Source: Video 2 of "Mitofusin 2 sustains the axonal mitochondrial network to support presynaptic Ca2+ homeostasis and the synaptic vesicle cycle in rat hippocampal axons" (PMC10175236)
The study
The authors grow dissociated embryonic rat hippocampal neurons in microfluidic devices, whose microchannels separate axons from cell bodies and dendrites, and use live fluorescent probes to study the traffic, fusion and quality control of axonal mitochondria and their relation to presynaptic function.

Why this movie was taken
It belongs to the experiments on unstressed neurons (no toxin, no knockdown). Neurons were transfected with roGFP targeted to the mitochondrial matrix, a redox-sensitive probe. The view is in the axon chamber, near the microchannels. One panel shows the background-subtracted ratio of the two roGFP signals in the Fire colour scale: purple is a low ratio (more reduced), white a high ratio (more oxidized). The axons themselves are not labelled, and the direction towards the cell bodies is not marked in the frames. Wide-field imaging, one frame every 5 s for 5 min; clock in min:s at top left, colour bar at bottom left. Scale bar 5 µm.

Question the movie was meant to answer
How do individual mitochondria in an unstressed axon behave over time, and how does their redox ratio relate to that behaviour?

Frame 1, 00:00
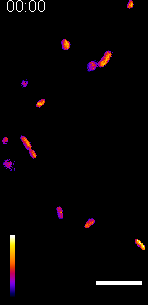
These axons house their mitochondria as short, separate organelles rather than a connected network: about a dozen lie scattered here, most roughly 1 µm long and the longest 2-3 µm. Each supplies ATP and buffers calcium locally. In other work, most axonal mitochondria stay anchored while a minority ride kinesin outward or dynein back towards the cell body along microtubules, and they mix contents when they meet and fuse. The axons are unlabelled, so only the matrices show, and which mitochondria share an axon can only be guessed from their alignment.

Matrix roGFP carries a cysteine pair that forms a disulfide under oxidation, so its ratio reports the local thiol redox balance, mainly glutathione, rather than ATP output or membrane potential. The movie can test whether that balance tracks movement, contact or fusion.

Even without stress, the population is already uneven. One elongated mitochondrion far from the others is the most oxidized, while several small, rounded ones are more reduced, though their ragged edges suggest weak or defocused signal and a less certain ratio. A reduced round mitochondrion abuts a longer, more oxidized one, and another elongated profile narrows near one end. Either could be two neighbours touching, or a fusion or fission intermediate; a single frame cannot tell, nor show who is moving.

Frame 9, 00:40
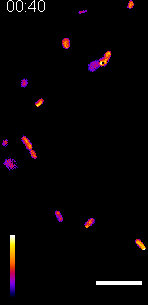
Over these 40 s the axons hold nearly all their mitochondria in place, as expected if most are anchored to the cytoskeleton. The clearest mover, a short reduced rod in the lower axon region, shifts about 0.3 µm one way, then back past its start. That is jitter rather than sustained transport, and probably reflects a loose tether or brief opposing motor pulls. An oxidized tip flashes on it at 00:10 and again at 00:30-00:35, each time while it shifts, and vanishes when it rests, so displacement between the two roGFP exposures is likelier than an oxidative burst.

The reduced round mitochondrion and its oxidized neighbour barely touch at 00:25, part briefly at 00:30, then press together again, keeping distinct ratios throughout. Fused matrices would normally share roGFP within seconds, so contact without mixing is the better reading; the extreme rim and hole sit inside the oxidized partner's near end and are probably ratio artefacts. The constricted mitochondrion neither divides nor separates, and its halves stay similarly oxidized. A faint, reduced profile near the top appears without visible travel, perhaps by entering focus.

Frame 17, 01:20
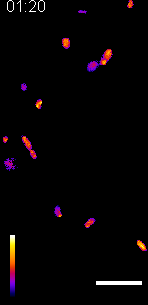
Anchoring still dominates, with no mitochondrion making a sustained run, but several shift within their axons. A short rod pivots: its long axis swings to nearly crosswise at 01:00, back, then upright by 01:15, as if one attachment point holds while motors or a bending axon turn the rest. Its white end at 01:15 lasts one frame and comes with the last swing, so mismatch between the two exposures again explains it better than oxidation. The loosely tethered reduced rod in the lower region creeps about 0.5 µm back over the whole interval, and a small reduced neighbour of the pivoting rod hops about 0.4 µm just before 01:20. The hop leaves its redox state unchanged.

At 01:20 the touching pair loosens to a thin contact as the oxidized partner's bulk shifts away. The hole in that partner's near end vanishes as this end thins, which fits pixels dropping out only where the matrix signal is strong, though a contribution from overlap is possible. Their ratios never converged, which strengthens contact without matrix mixing. The constricted mitochondrion remains undivided.

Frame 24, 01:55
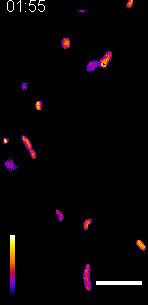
One axon now delivers a travelling mitochondrion, the first clear candidate for sustained transport. A rod about 3 µm long, absent at 01:45, lies wholly inside the lower edge at 01:50. If it crossed that edge, its front covered at least 3.5 µm in 5 s, about 0.7 µm/s, typical of microtubule motors. It then advances only about 0.8 µm by 01:55 and straightens, perhaps as drag or opposing motors slow it. Without the axon's orientation, kinesin and dynein cannot be distinguished. Its ratio stays fairly uniform and moderately reduced, so transport needs no conspicuous matrix oxidation.

Meanwhile, a small, nearly stationary mitochondrion at the left edge shows a high ratio from 01:30 onward. This persists longer than earlier flashes and may be local oxidation, although its tiny area leaves it vulnerable to registration error.

The oxidized partner slides back against its reduced neighbour by 01:30 and its hole returns, but the two part completely at 01:50 with the hole still there, before touching again at 01:55. The hole therefore does not need overlap; excluded or saturated pixels in a bright matrix fit better. Their ratios differ together and apart, so matrix mixing remains unsupported. The constricted mitochondrion stays undivided.

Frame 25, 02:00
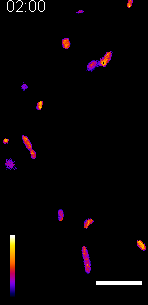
The travelling mitochondrion resumes its run, which confirms motor-driven transport: it moves another 1.9 µm or so in the same direction in 5 s, about 0.4 µm/s, more than twice its pace in the previous interval. The slowdown at 01:55 was therefore a brief hesitation. Stop-and-go travel of this kind is typical of axonal mitochondria and probably reflects motors detaching and rebinding, or brief opposing pulls. The organelle keeps its length and tilts slightly, likely following the course of its axon, while its matrix roGFP stays moderately reduced through both slow and fast phases.

Its leading end is now roughly 2 µm from a short, more oxidized rod that has stayed anchored since the start and only shifts and turns slightly. This is not the loosely tethered, more reduced rod, which lies farther on. If the traveller and the oxidized rod share an axon, they may soon meet, but they could still pass on separate tracks or in neighbouring axons.

The small left-edge mitochondrion loses its extreme spot, but its overall ratio stays high, so local oxidation remains open. The touching pair still shows no convergence.

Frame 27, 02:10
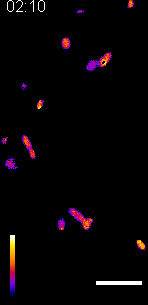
The travelling mitochondrion slows, then runs fast and reaches the short oxidized rod. It covers only 0.5-0.7 µm by 02:05, then roughly 4 µm by 02:10, about 0.8 µm/s on average, while swinging to a diagonal course. This is stop-and-go motor transport again. Its leading end now lies beyond the rod and its rear overlaps or abuts it, so it is probably passing alongside rather than docking end to end. The rod stays more oxidized than the traveller's free part, so matrix mixing is not evident; overlap, tethering and early fusion remain possible.

The traveller's extreme leading-tip ratio at 02:05 vanishes by 02:10, fitting motion between exposures better than an oxidative burst. The loosely tethered, more reduced rod, in place until 02:05, then shifts about 1 µm opposite to the traveller's overall advance. Its jitter has become a directed step, so motors can pull both ways in this region, though not necessarily in one axon.

The touching pair keeps its ratio difference. The left-edge mitochondrion's ratio falls back by 02:05, which weakens the case for lasting oxidation there.

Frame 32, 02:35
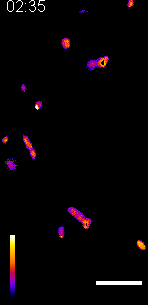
The travelling mitochondrion halts beside the oxidized rod after its fast run: its free end stays within about 0.4 µm for 25 s, with a small recoil at 02:15. Capture by a shared anchor, stalled motors or contact with the rod could each hold it. The rod keeps a clearly higher ratio than the traveller's body in every frame. Complete fusion should have left one uniform matrix, so overlap or tethering fits better, and mixing is not evident after 25 s of contact.

The loosely tethered reduced rod continues its opposite-directed travel in two steps, roughly 0.5 µm by 02:15 and 0.3 µm by 02:35, with a pause between.

In the touching pair, the oxidized partner shortens abruptly from about 2 to 1.5 µm at 02:30, probably by tilting or rounding, without converging on its neighbour. Its hole persists when contact thins at 02:15-02:20 and enlarges at 02:35 as the partner becomes compact, and the isolated oxidized mitochondrion shows one at 02:25. Excluded or saturated pixels in bright matrices would explain both, so the ratio around the hole may also be overstated.

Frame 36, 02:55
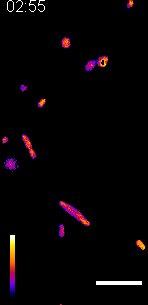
The travelling mitochondrion and the oxidized rod now behave as one mechanically linked unit. The traveller's free end advances about 0.8 µm by 02:40, pauses, then gains another 0.5-0.6 µm by 02:55. The rod swings from a bent knee into line behind it, giving a smooth profile about 4 µm long, close to their summed lengths. Motors are probably pulling the front while the rear resists.

The rod end keeps its own higher ratio, close to its value before they met, while the body ahead stays more reduced. The smooth outline would suit fusion, but a persistent step in ratio argues against free spread of roGFP between the two; an end-to-end tether, or membranes joined without much matrix exchange, fits better.

The touching pair's contact thins to almost nothing at 02:45 with its ratio difference intact, again favouring contact alone. The reduced partner flashes a high ratio at one end at 02:50 only, and in the pivoting rod the extreme ratio switches ends between 02:35 and 02:50; motion between exposures could produce both. The faint profile near the top is lost from 02:40, probably by leaving focus.

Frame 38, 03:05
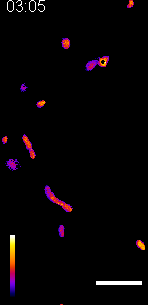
The linked pair now travels as a single cargo. It creeps about 0.3 µm by 03:00, then runs roughly 2 µm by 03:05, about 0.4 µm/s, with front and rear covering nearly the same distance and total length holding near 4 µm. The oxidized rod, anchored for the first two minutes, has evidently lost its hold and is being carried along, so motor force reaches the whole unit. Its new bend probably follows the axon's course.

The link is strong, but common movement does not show a common matrix. A narrowed stretch sits ahead of the rear portion, the rear still has the rod's higher ratio, and the leading end stays more reduced than the rest. Two mitochondria tightly tethered end to end fit this well; fusion with incomplete mixing would also fit. The oxidized leading tip at 03:00 is gone by 03:05, so it says little about redox.

The loosely tethered reduced rod moves about 0.4 µm farther away and returns, pausing its net travel. The touching pair renews contact without its ratios converging, and the constricted mitochondrion remains undivided.

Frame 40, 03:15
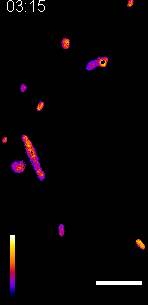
The linked pair speeds up and reaches the constricted mitochondrion, turning one travelling cargo into a second encounter. It advances about 0.6-0.7 µm by 03:10, then its rear end covers nearly 4 µm by 03:15, roughly 0.8 µm/s. Nothing is left behind, so its join withstands a fast run. At 03:10 its rear still has a higher ratio than its front, with the most reduced stretch just ahead of the join, so half a minute of shared travel has not evened out the two matrices. That suits a strong tether better than full fusion.

The constricted mitochondrion stays anchored, its far end fixed. The joint profile is about 5.5 µm, against nearly 7 µm for the two summed, and is thicker in the middle, so they probably overlap side by side rather than having fused. Holes newly appear in that overlap, fitting pixel exclusion where signals add.

The faint round mitochondrion beside them shifts about 0.7 µm towards them and becomes better defined, probably by entering focus, so its slightly higher ratio need not mean oxidation.

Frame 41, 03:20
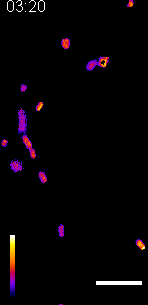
The linked pair comes apart: the front mitochondrion runs on past the constricted one while its rear partner stays behind. The front piece, about 2.8 µm long, advances 3-4 µm (0.6-0.7 µm/s) and just clears the anchored mitochondrion. The rear piece, about 1.4 µm, slips back some 0.3-0.4 µm, perhaps recoiling as tension on the link is released or pulled by opposing motors. These lengths match the original traveller and rod, so the unit broke at the junction where they met. A breakable tether explains that simply; brief fusion followed by fission at the same place also would.

The released rod has a lower ratio than it had before the meeting or during the joint run. That could be late matrix exchange, a real reduction or a change of focus, and one frame cannot choose. It still exceeds the traveller, but the traveller's ragged edges suggest weak, blurred or defocused signal, so that contrast is unreliable.

The constricted mitochondrion keeps its position, about 2.9 µm length, narrowing and ratio, as expected if the second encounter was side-by-side passage without mixing. The faint round mitochondrion loses definition again, consistent with a focus change.

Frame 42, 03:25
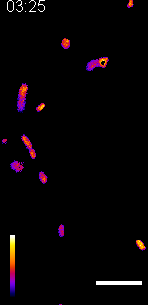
The travelling mitochondrion keeps its momentum after losing the rod and reaches the small reduced neighbour of the pivoting rod, which has waited almost in place since its hop at 01:20. The traveller's rear advances about 2.5 µm, or 0.5 µm/s, so losing its cargo partner neither stalls nor obviously speeds its motors. The small mitochondrion is no longer separate: its former position lies inside the traveller's leading end. The profile is a little over 3 µm long, against roughly 3.6 µm for the two summed, so overlap is likely; fusion cannot be judged from one frame.

The leading part now shows a higher ratio than the rear. Simply overlapping or mixing two reduced matrices should not raise the ratio, so motion between exposures is the likelier cause, although local oxidation remains possible until the organelle pauses.

The dropped rod stays put, apparently anchored again, and the constricted mitochondrion is undisturbed behind the traveller. The touching pair regains a broader contact with its ratio difference intact.

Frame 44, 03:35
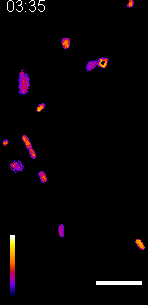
The travelling mitochondrion pauses beside the small reduced neighbour, then resumes in the same direction. Its rear holds still until 03:30, then advances about 1.8 µm by 03:35, roughly 0.4 µm/s, so the meeting delays the motors but does not capture their cargo. The higher ratio at its leading end is gone once it pauses, and the matrix becomes nearly uniform and moderately reduced, which supports motion between exposures over local oxidation.

The neighbour has not reappeared, but the traveller still covers its last known position, so fusion, carriage and passage alongside all remain open. The profile shortens from about 3.3 to 2.8 µm and widens by a third or more, with a narrow tip on one side; side-by-side overlap would explain this, though defocus or rounding could too. Because both were already reduced, a uniform ratio cannot reveal mixing.

The dropped rod and constricted mitochondrion stay anchored. The touching pair's contact thins again without its ratios converging.

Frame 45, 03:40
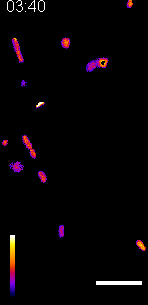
The travelling mitochondrion leaves the small reduced neighbour behind, so this meeting most likely ended as passage alongside rather than lasting fusion or carriage. It runs about 3.5 µm in 5 s, roughly 0.7 µm/s, at about its earlier length of 2.8-2.9 µm. A faint, reduced body reappears about 0.4 µm farther along the traveller's direction than before, perhaps dragged by the contact, and the traveller is slim again, as expected if the thick profile at 03:35 included side-by-side overlap, with defocus adding to it. The remnant is weak and ragged, so a shed fragment or brief fusion followed by fission cannot be excluded.

The traveller's ratio is higher than at 03:35 and than on its arrival, and now about equals that of the dropped rod, which has stayed lower since its release. Convergence of this kind would suit late exchange between the two, but recovered definition and fast movement make one frame uncertain.

The pivoting rod suddenly shows an extreme ratio along one side, with a low rim opposite and part of its profile missing. That asymmetry suggests it moved between exposures; persistence while still would point to oxidation. The touching pair keeps its ratio difference.

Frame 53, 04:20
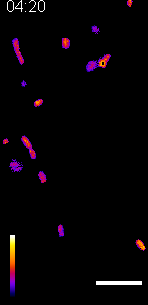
The travelling mitochondrion halts after its long run. It stays within about 0.3 µm of its 03:40 position for 40 s, keeping its length. Motor detachment or capture by an anchor would both fit. Its raised leading tip is gone by 03:45, again pointing to motion between exposures. At rest its ratio stays within a few per cent of the dropped rod's, whereas before they met the rod was about a quarter higher. Late exchange during a brief fusion would explain this, but sharper focus of the traveller could raise its ratio too. The faint neighbour stays in place, favouring a separate mitochondrion over a passing artefact.

The pivoting rod keeps swinging. Its extreme ratio returns along one side at 04:10-04:15 and is gone by 04:20, so movement explains it. Beneath these flashes its overall ratio falls by about a fifth from 03:45, more than in other mitochondria. It may be turning more reduced, although its broader profile allows a focus change.

In the touching pair, the oxidized partner lengthens from roughly 1.3 to 1.8 µm, without converging. A faint, reduced profile appears near the top at 04:20, after a speck about 3 µm away at 04:15: a fast-moving mitochondrion or two objects entering focus.

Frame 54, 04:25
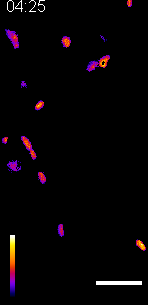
The travelling mitochondrion breaks its roughly 45 s halt and resumes in the same overall direction. Its rear advances about 1.8 µm and its front about 1.4 µm, or 0.3-0.4 µm/s, so the pause was reversible: motors probably re-engaged or a temporary anchor let go. Its profile shortens from about 2.9 to 2.4 µm and widens with a ragged leading side, which may reflect tilting or defocus rather than true contraction.

That leading side now has a lower ratio than the rest, so raised leading tips are not a consistent accompaniment of movement. Exposure timing or defocus could explain this without a redox change.

The faint neighbour stays behind at its usual place, strengthening the case that it is a separate mitochondrion. The pivoting rod turns by some 20° without an extreme ratio.

Near the top, the faint profile is replaced by a thin sliver about 1.3 µm away; movement or a focus change could account for it. The touching pair remains unmixed.

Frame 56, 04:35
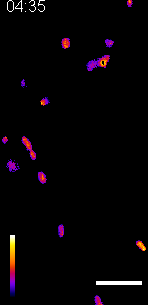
One axon loses its travelling mitochondrion from view while another mitochondrion comes in at the edge where the traveller first appeared. The traveller is gone by 04:30. Leaving along its last course would need roughly 3.5 µm in 5 s, about 0.7 µm/s, within its earlier range, so resumed motor transport is likely; it was already ragged, so loss of focus remains possible. The faint neighbour stays, which makes it still more likely to be a separate mitochondrion.

The newcomer advances about 0.5 µm between 04:30 and 04:35, in the traveller's overall direction but much more slowly. Its ratio is moderately reduced. A shared axon cannot be shown.

The pivoting rod drops further in ratio by 04:30, without an extreme end, then jumps about 0.6 µm by 04:35, with a high trailing end and a low leading one. That polarity fits displacement between exposures. Near the top, a small reduced profile reappears about 0.9 µm farther along the same diagonal, roughly 5 µm from the speck of 04:15, so one mitochondrion moving along an axon through changing focus is becoming the simpler reading. The touching pair broadens its contact without converging, and the constricted mitochondrion stays undivided.

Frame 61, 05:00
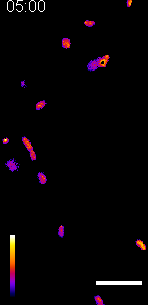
The axons settle back into anchoring. The newcomer stalls near its entry point for the last 20-25 s, and the flash at its tip at 04:40 does not persist. The pivoting rod slips back about 0.5 µm by 04:40 to its usual place, then only wobbles, as a tether would allow. Its end-to-end difference largely fades, but its overall ratio stays about 40% below its early level while still, so it may really have become more reduced; a broader, less focused profile could contribute.

Near the top, the faint profile turns round: it retraces its diagonal by about 3 µm between 04:35 and 04:50, sharpens into a mitochondrion about 1 µm long and stops. A single mitochondrion reversing along an axon through changing focus is the simplest reading, though separate organelles remain possible. Its higher ratio may simply reflect better signal.

The left-edge mitochondrion turns high again from 04:45 while almost still; local oxidation is possible, but its size limits confidence.

After five minutes, the touching pair still differs in ratio, the constricted mitochondrion is undivided and the isolated one remains strongly oxidized. Most organelles thus keep their redox rank; the pivoting rod and the traveller with its dropped partner are the exceptions.

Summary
These axons keep most mitochondria anchored and move a few in stop-and-go runs typical of microtubule motors. Until 01:45 the organelles mainly jitter and pivot. At 01:50 a rod about 3 µm long appears and runs at 0.4-0.8 µm/s between pauses. It meets a short, more oxidized rod at 02:10, carries it from about 02:40, and drops it at 03:20 about 7 µm from its starting place. The traveller passes an anchored, constricted mitochondrion and a faint reduced one, halts from 03:40, resumes at 04:25 and is gone by 04:30. A loosely tethered reduced rod shifts about 1.7 µm the other way between 02:00 and 03:15. Near the top, a faint profile moves about 5 µm from 04:15 and turns back about 3 µm by 04:50, probably one mitochondrion reversing. A slower newcomer stalls near the traveller's entry point.

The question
The movie answers this partly. It clearly shows that behaviour is heterogeneous: anchoring, wobbling, pausing, directed runs and temporary joint transport (02:00-04:25). Ratios also differ between mitochondria, and most keep their rank for five minutes, including the touching pair and the isolated oxidized mitochondrion (compare 00:00 and 05:00), while ratios across the field sink by roughly a tenth.

I see no consistent link between ratio and movement. Reduced mitochondria include both moving and stationary ones, and long contact need not equalize ratios. Brief extreme ratios, as at 03:40, often accompany movement and probably reflect displacement between exposures. There are two exceptions to stability. The pivoting rod falls by about 40% from 03:45 onward while staying in place, and the traveller and its dropped partner end with similar ratios. Focus could contribute to both. With one main traveller, no calibration and unlabelled axons, a subtle link cannot be excluded. Complete, lasting fusion was not established.

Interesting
First, one mitochondrion carries another and then releases it (02:40-03:20). Their ratios stayed distinct until at least 03:10, which suits a breakable tether. Yet afterwards the rod is lower, the traveller higher, and the two nearly equal (03:40-04:20), as a brief late fusion would leave them. In other cells, nearly half of fusions are such transient events that exchange matrix (PMC9626967), and in fly axons most fusion and fission events pair a moving with a stationary mitochondrion (PMC4705540). I am confident of the joint movement but not of the mechanism. Photoactivating matrix GFP in one partner, with an outer-membrane marker, would show whether contents pass.

Second, the touching pair keeps different ratios through five minutes of mostly continuous contact, with brief separations at 00:30 and 01:50. Separate matrices may hold separate redox balances, or the two may lie in different axons. I am fairly sure they do not fully mix, although the hole in the oxidized partner warns of excluded or saturated pixels. An axon label, super-resolution imaging and mitofusin or OPA1 manipulation would help.

Third, the constricted mitochondrion neither divides nor separates, even when the traveller passes. It could be a stalled fission site or two abutting organelles; I cannot tell which. Drp1 and ER labels, plus photobleaching one half, would distinguish them.

